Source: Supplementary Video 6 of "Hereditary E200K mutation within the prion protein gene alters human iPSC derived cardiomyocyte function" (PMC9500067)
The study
The authors differentiate human induced pluripotent stem cells into cardiomyocyte cultures and compare control donors, an asymptomatic E200K carrier and a Down Syndrome donor. They also use CRISPR-Cas9-edited lines with zero, one or two lysine alleles at codon 200, testing electrical activity and mitochondrial function.

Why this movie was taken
It is part of the basic visual description of the differentiated cultures. It is a single brightfield view of a living culture on an inverted microscope, with no fluorescent marker described. The file has no label. By file order it is most likely the carrier-donor line with the mutation corrected (200 E/E); the paper's own numbering could instead make it the unedited E200K carrier line. Age is probably about 14 days from the start of differentiation, but is not stated for this movie. Frame interval, duration and scale are not given; about half of the frames are duplicates.

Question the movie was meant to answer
Does this culture show contractile activity, and if so, where in the field and with what rhythm?

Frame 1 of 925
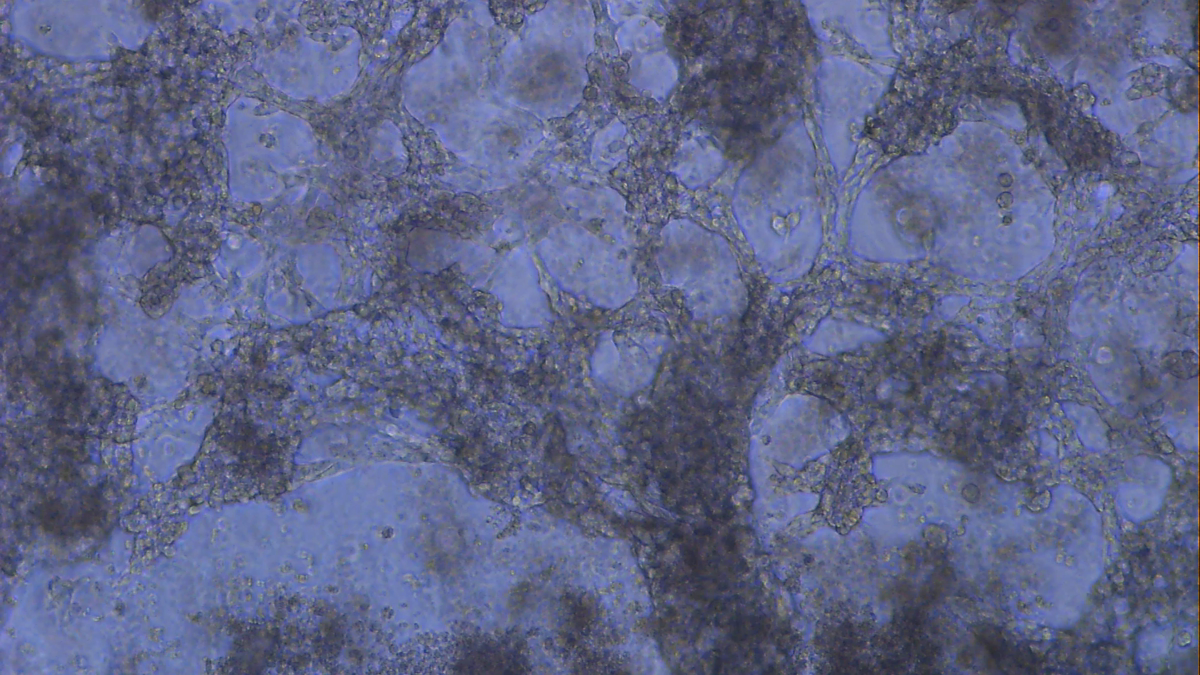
This culture of human iPSC-derived cardiomyocytes has drawn itself into a network: thick, multilayered cell ridges and clumps, dark because they block transmitted light, are joined by thinner cords that span rounded, cell-poor gaps. The taut, concave edges of those gaps suggest that the cells are pulling on one another and on their matrix, and aligned, elongated cells in the thinner cords fit a tissue under tension. Brightfield cannot identify cell types, so stromal or other non-myocytes are probably mixed in. Rounded, loose cells and debris lie in the gaps, as is common after the cell loss of differentiation.

In such cultures generally, immature cardiomyocytes depolarise spontaneously through membrane pacemaker currents and calcium cycling from the sarcoplasmic reticulum. Calcium entry then triggers further release, sarcomeres shorten, and gap junctions pass the excitation to neighbours; mitochondria supply most or part of the ATP, depending on maturity. The line, probably the carrier's with PRNP corrected to 200 E/E, is filmed to see whether that chain ends in contraction, and whether connected strands beat together or separate islands keep their own rhythm.

One still frame cannot tell a relaxed strand from a shortened one, so contractile activity remains open; the cords do provide possible mechanical and electrical bridges between clumps.

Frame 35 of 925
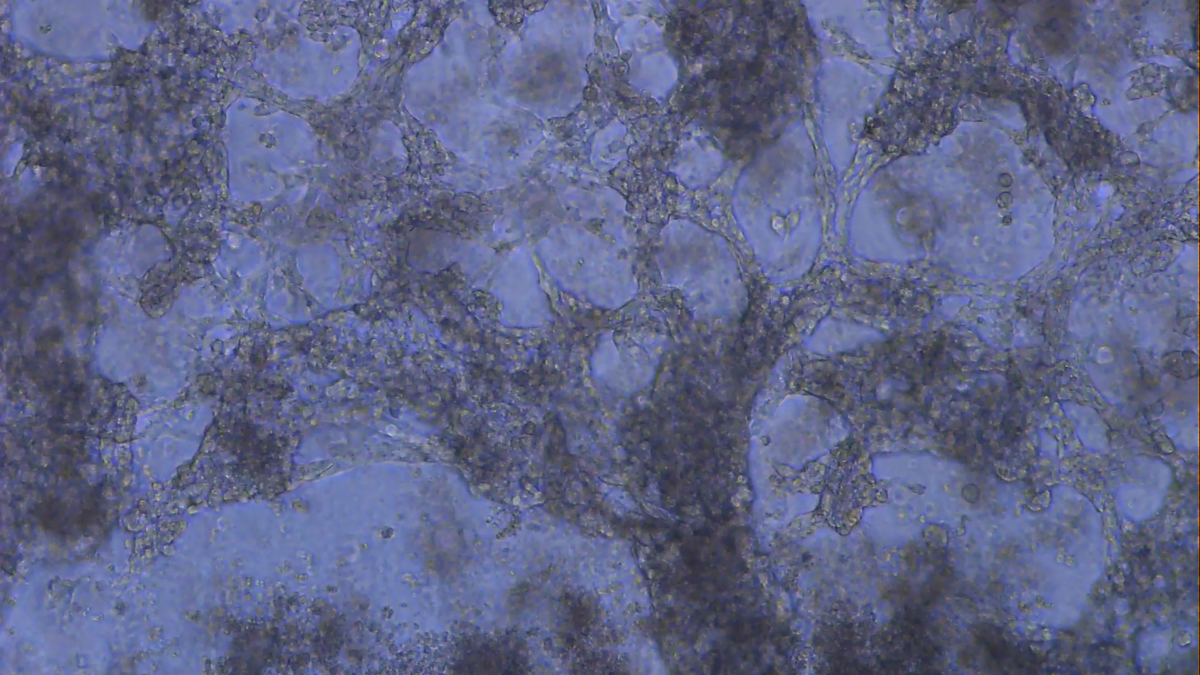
The culture contracts once in this interval, and the beat reaches nearly the whole network. After about sixteen still frames, the foot of the central ridge and the tissue towards the right edge are tugged away first, near frame 17, and the ridge foot has moved about one cell width by frame 21. The left cell mass and its attached cluster are at first towed towards the ridge. Then, near frame 22, the cluster reverses and is drawn up and in towards the left mass, also by about a cell width, peaking near frame 25. Cords and gap walls elsewhere shift by a fraction of a cell.

Opposite pulls in different places rule out stage movement and suggest at least two shortening regions, with the lower right leading and the left mass following a few frames later. Excitation probably spreads between them through coupled myocytes, raising calcium and shortening sarcomeres in turn; a stretch-triggered response of the left mass is also possible, and voltage and calcium are not reported.

Both regions recoil most of the way within about ten frames, as expected when calcium is cleared and stretched matrix restores the shape. One beat gives no rhythm.

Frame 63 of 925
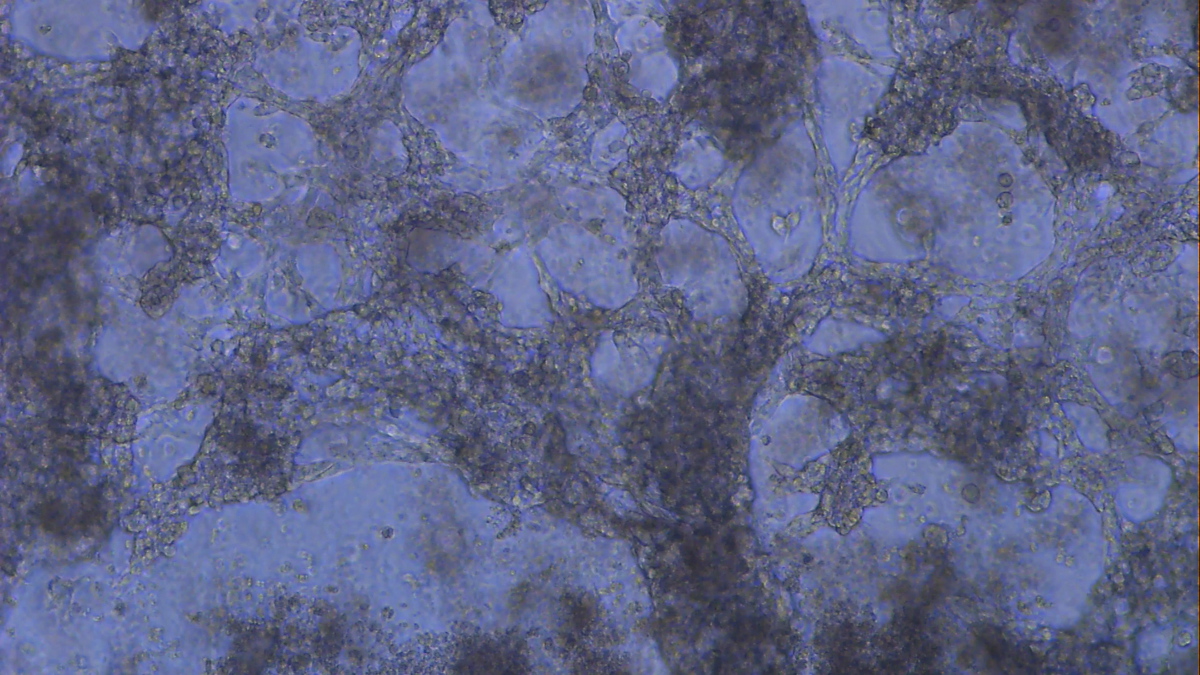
The culture rests after its beat, and the tissue makes a last small return rather than a new contraction. The left mass, its cluster and the foot of the central ridge creep back by less than a tenth of a cell width, while the junction where two slender cords meet the ridge keeps its angle and the gaps keep their outlines.

This slow tail follows a fast recoil, which fits a viscoelastic tissue: once cross-bridges have let go, matrix and passive cells probably settle more slowly than the muscle relaxes. A lingering trace of activation from slow calcium removal could do the same.

The cords had been tugged and released in the beat, so their unchanged curvature now shows that they recovered their resting length. A pause of at least this length separates beats; the cells could be between spontaneous depolarisations, but excitation is not visible here.

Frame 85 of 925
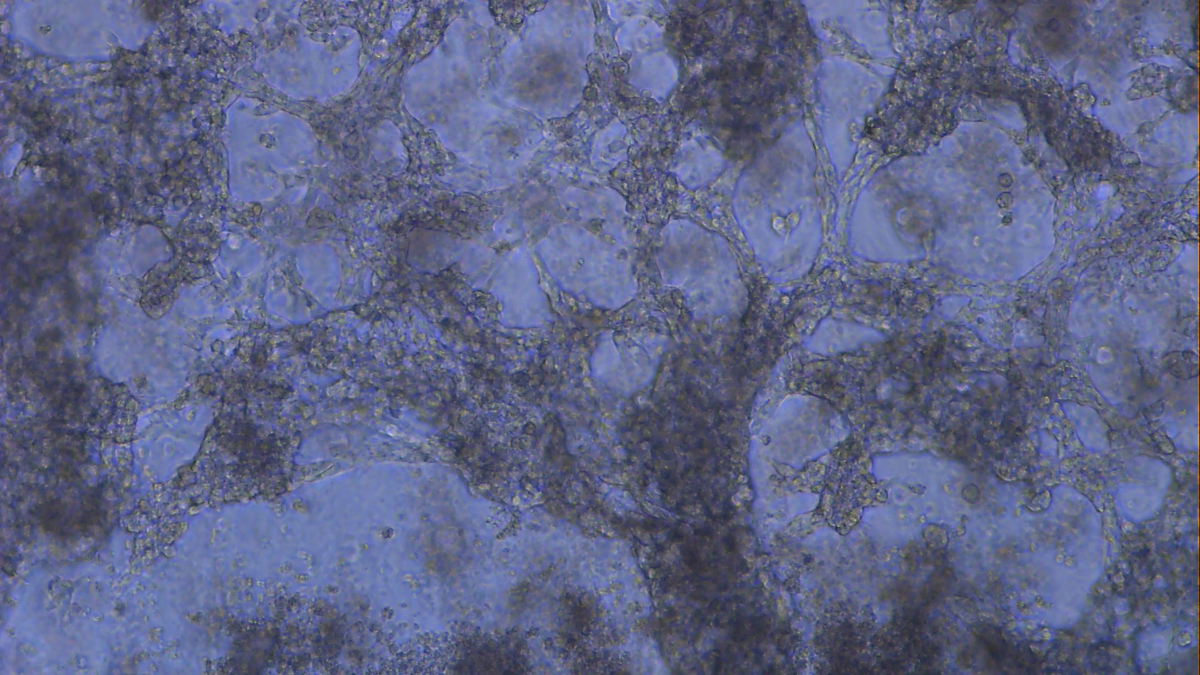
The culture stays at rest, with no second contraction. At the junction above the central ridge the two slender cords keep their angle, and the foot of the ridge and the cluster on the left mass, which both moved by about a cell width in the beat, now hold their places.

These sites responded clearly before, so their stillness means that the shared contraction did not fire here, rather than being too small to see. Nearly 70 frames have passed since the beat began, so its pacemaker is slow, intermittent, or was firing only once. In immature cardiomyocytes generally, membrane pacemaker currents and calcium cycling bring the cell back towards threshold, and that approach can be slow or fail.

Because neither voltage nor calcium is reported, the pause cannot show which step is limiting, and it says nothing specific about PRNP.

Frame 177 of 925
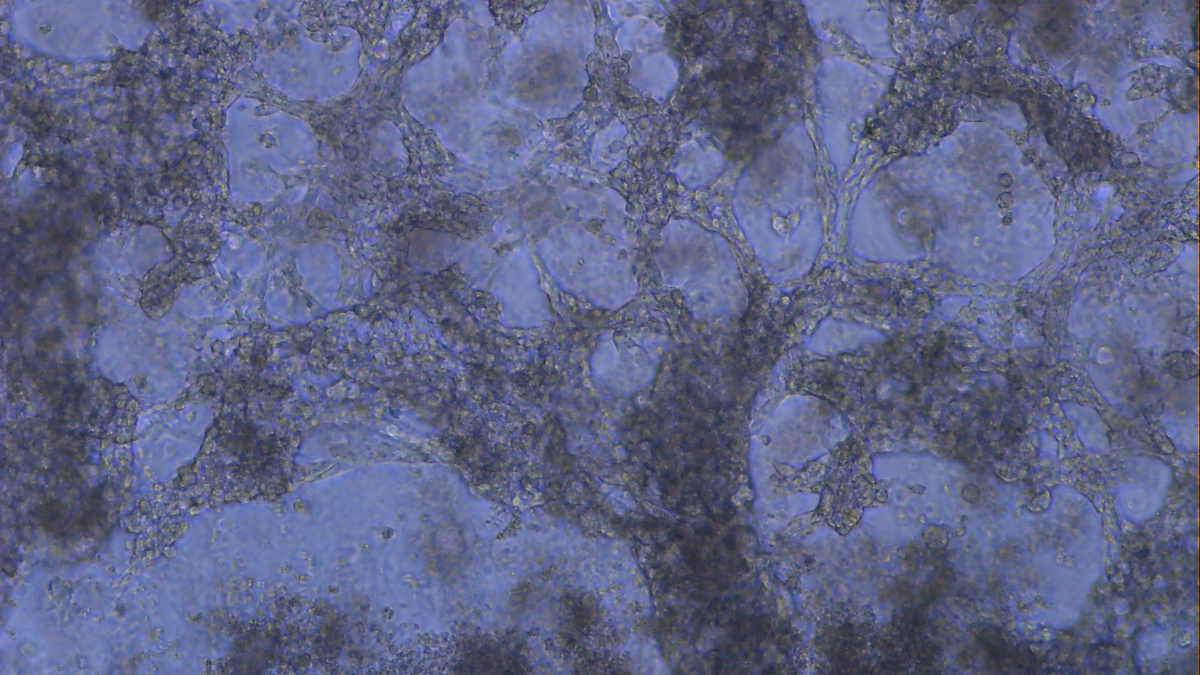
The main network stays at rest, but a second, independent beating site appears: a small rounded cell aggregate at the far right edge of the field, beyond the dense arched cord. It twitches twice, near frames 88 and 170, each time shifting by about a fifth of a cell width towards the edge and returning within about eight frames. The cells attached to its side barely follow, and the lobed mass, its projecting tongue and the central ridge do not move at all.

A fast pull with complete recoil, repeated in the same direction after about 82 frames, fits a pocket of myocytes with its own pacemaker better than fluid movement or drift. The aggregate is cut by the edge of the field, so the shortening cells may lie partly outside it.

The network does not respond to either twitch, so the aggregate is probably not electrically coupled to it, or delivers too little current to bring that much larger tissue to threshold. The network itself has now rested for about 160 frames since its beat.

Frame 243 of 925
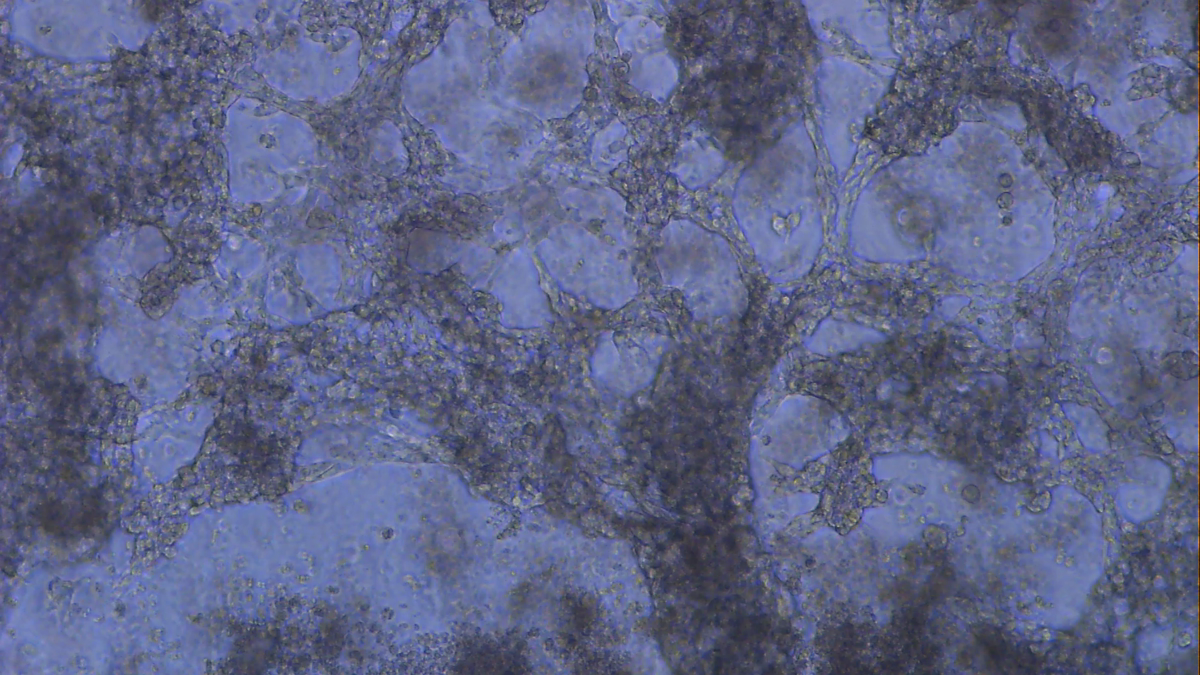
The culture makes no contraction anywhere in this interval. The strands on the far side of the lobed mass, where thin multicellular bridges divide small rounded gaps, keep their spacing, and so do the foot of the central ridge, the left mass and the small aggregate at the right edge.

The network has now rested for about 226 frames since its single beat. It returned to its earlier shape and held it, so the pause is not a sustained contraction, and the tissue between the beating sites stays elastic rather than remodelling. Either the pacemaker that started that beat is firing very slowly, or its depolarisations are falling short of threshold or not leaving the pacemaking cells; brightfield cannot separate these.

The aggregate last twitched about 73 frames ago, so with the spacing seen so far it should be due again soon.

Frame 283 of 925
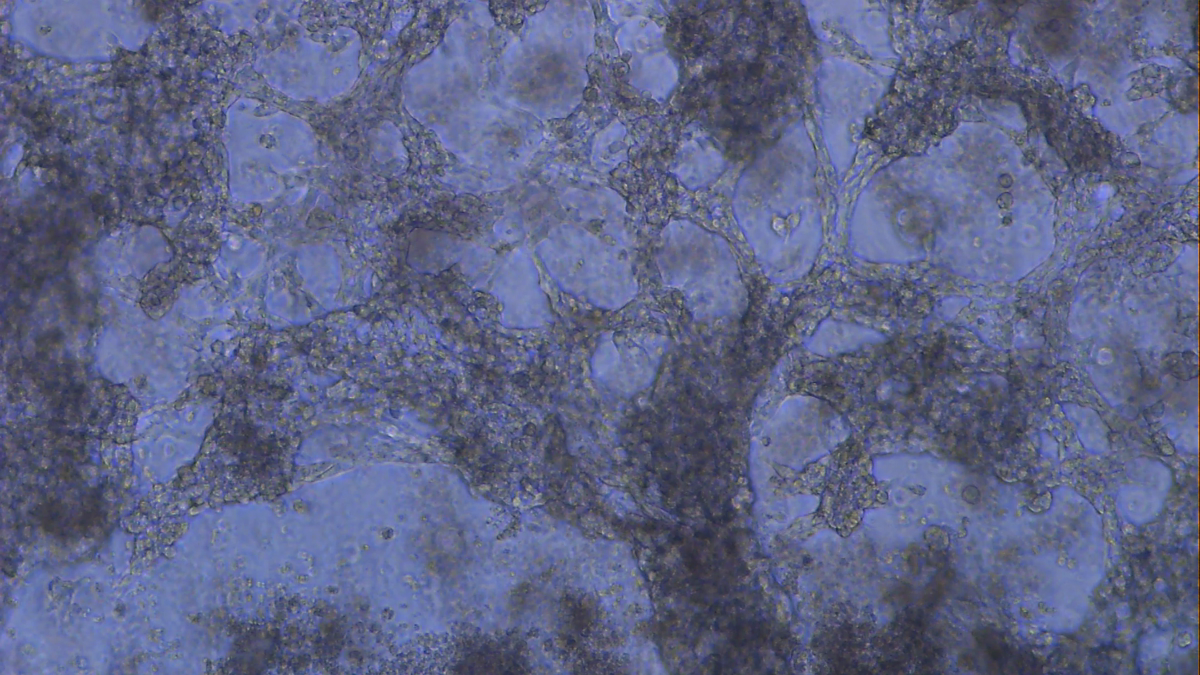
The network contracts again, about 226 frames after its first beat, and in the same order. Near frame 244 the foot of the central ridge and the tissue towards the right edge pull away first; the left mass is towed towards them, then near frame 248 reverses and draws its cluster up and in, peaking near frame 251. Ridge foot, blunt cell tongue and cluster each move by most of a cell width, and the clump across the small gap by somewhat less, so the left mass is one shortening region in a shared beat rather than an isolated twitch.

The repeated sequence fits excitation entering from the lower right, possibly from beyond the field, and reaching the left mass a few frames later, where calcium rises and sarcomeres shorten. Recovery takes about ten frames.

The aggregate at the right edge moves about twice as far as it would if only pulled or only twitching, near frame 249, so its own twitch probably coincides; that would continue its spacing of about 80 frames.

In the last frame the ridge foot starts to move again, about 39 frames after this beat began.

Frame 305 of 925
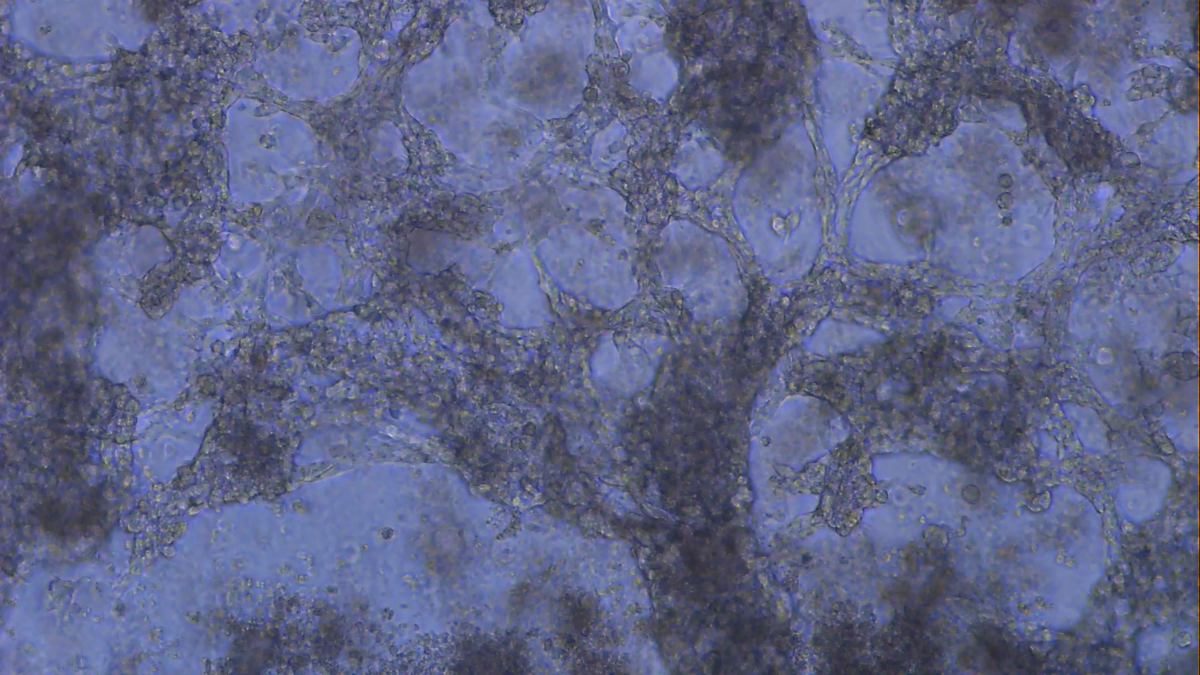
The network completes another beat, about 39 frames after the last, so a faster rhythm has begun after the long rest. The foot of the central ridge, already moving as the interval opens, peaks near frame 287; the left mass is towed, reverses near frame 287 and peaks near frame 291, drawing its cluster and the blunt cell tongue up and in. The clump across the small gap follows by about half a cell width.

The order is the same for the third time, which favours one leading site with the left mass recruited after it over two pacemakers that happen to coincide. Shortening then gives way to recoil as calcium is cleared, and most of the displacement is gone within about ten frames.

The aggregate at the right edge is only carried along here: it lacks the sharp movement towards the edge that marks its own twitch. Its silence while the network beats supports separate pacing. The frame interval is not given, so neither rhythm can be converted to a rate.

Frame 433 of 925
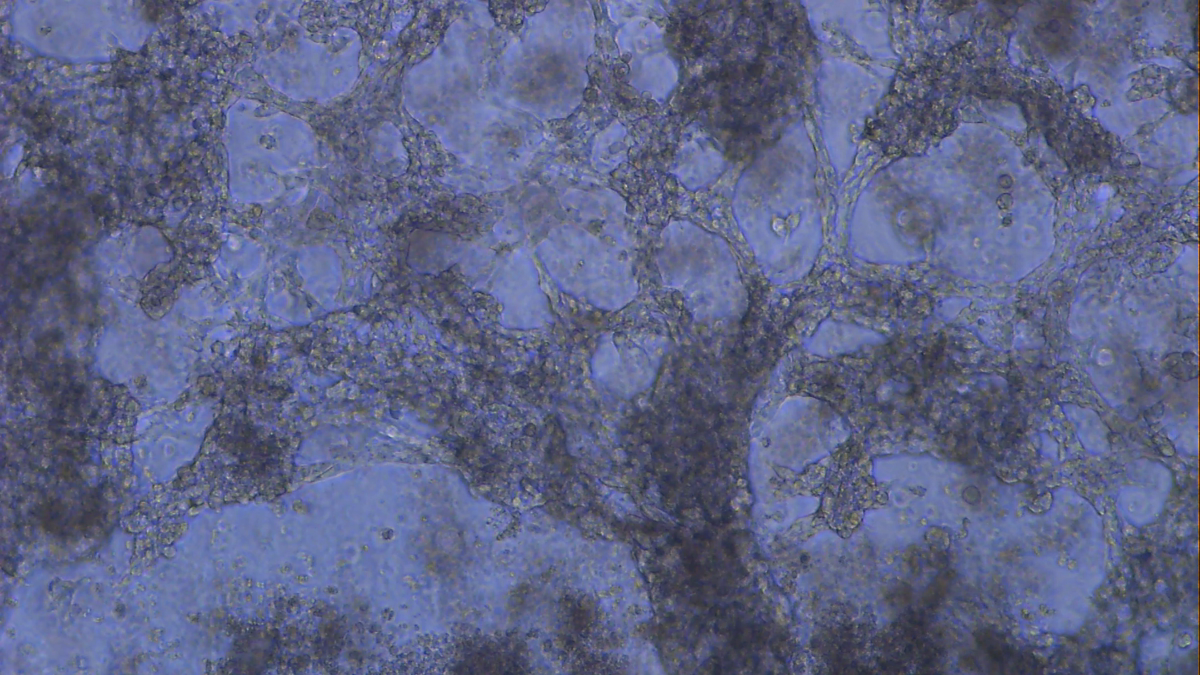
The network beats three more times, starting near frames 316, 351 and 387, and a further beat begins as the interval ends. With the two before them they form a train spaced 39, 34, 35 and 36 frames apart, so the pacemaker is now fairly regular, and the last gap lengthens to about 45. Each beat keeps the same order: the foot of the central ridge and the right-hand tissue first, then the left mass reversing its tow and pulling its cluster in. The blunt cell tongue and the clump across the small gap move with it.

The steady spacing fits cells that repolarise, clear calcium and drift back to threshold at much the same pace each time. Between beats the ridge foot stops just short of its earlier resting place, by less than a tenth of its excursion, so recovery is slightly incomplete at this spacing, whether from slow calcium removal or slow matrix recoil.

The aggregate at the right edge twitches on its own near frames 329 and 405, between network beats and about 76 to 80 frames apart. The train has not captured it, which argues for poor electrical coupling.

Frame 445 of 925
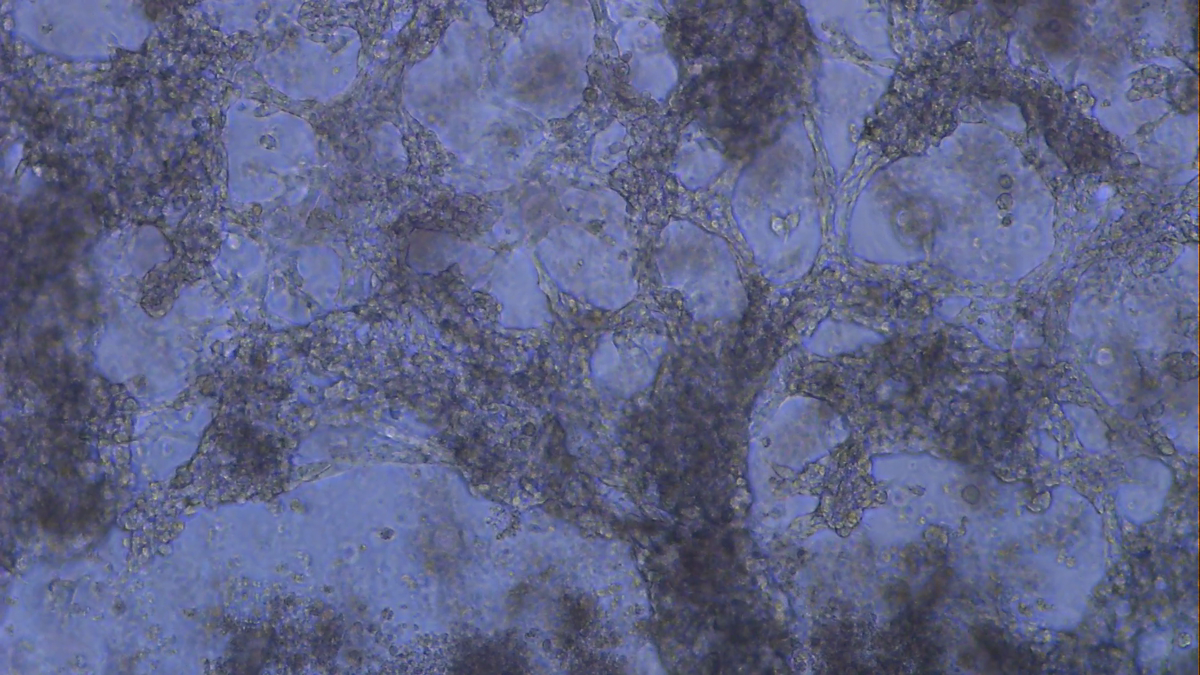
The network beats again, this one starting about 45 frames after the last, the longest gap in the present train. The foot of the central ridge leads and peaks near frame 437. The left mass is first towed towards it, then near frame 438 reverses and draws its cluster and the blunt cell tongue up and in, peaking by frame 441. At the end the cluster still holds about a third of its displacement and the ridge foot about a fifth.

The upstroke at the ridge foot takes about five frames and the recovery lasts longer. That is expected when calcium release recruits myocytes almost at once, while calcium clearance and elastic recoil take more time. The left mass peaks and relaxes a few frames behind the ridge foot, which fits later activation.

The train speeded up a little and is now slowing. A pacemaker that approaches threshold more slowly would do that, although one longer gap is not enough to show that it is failing.

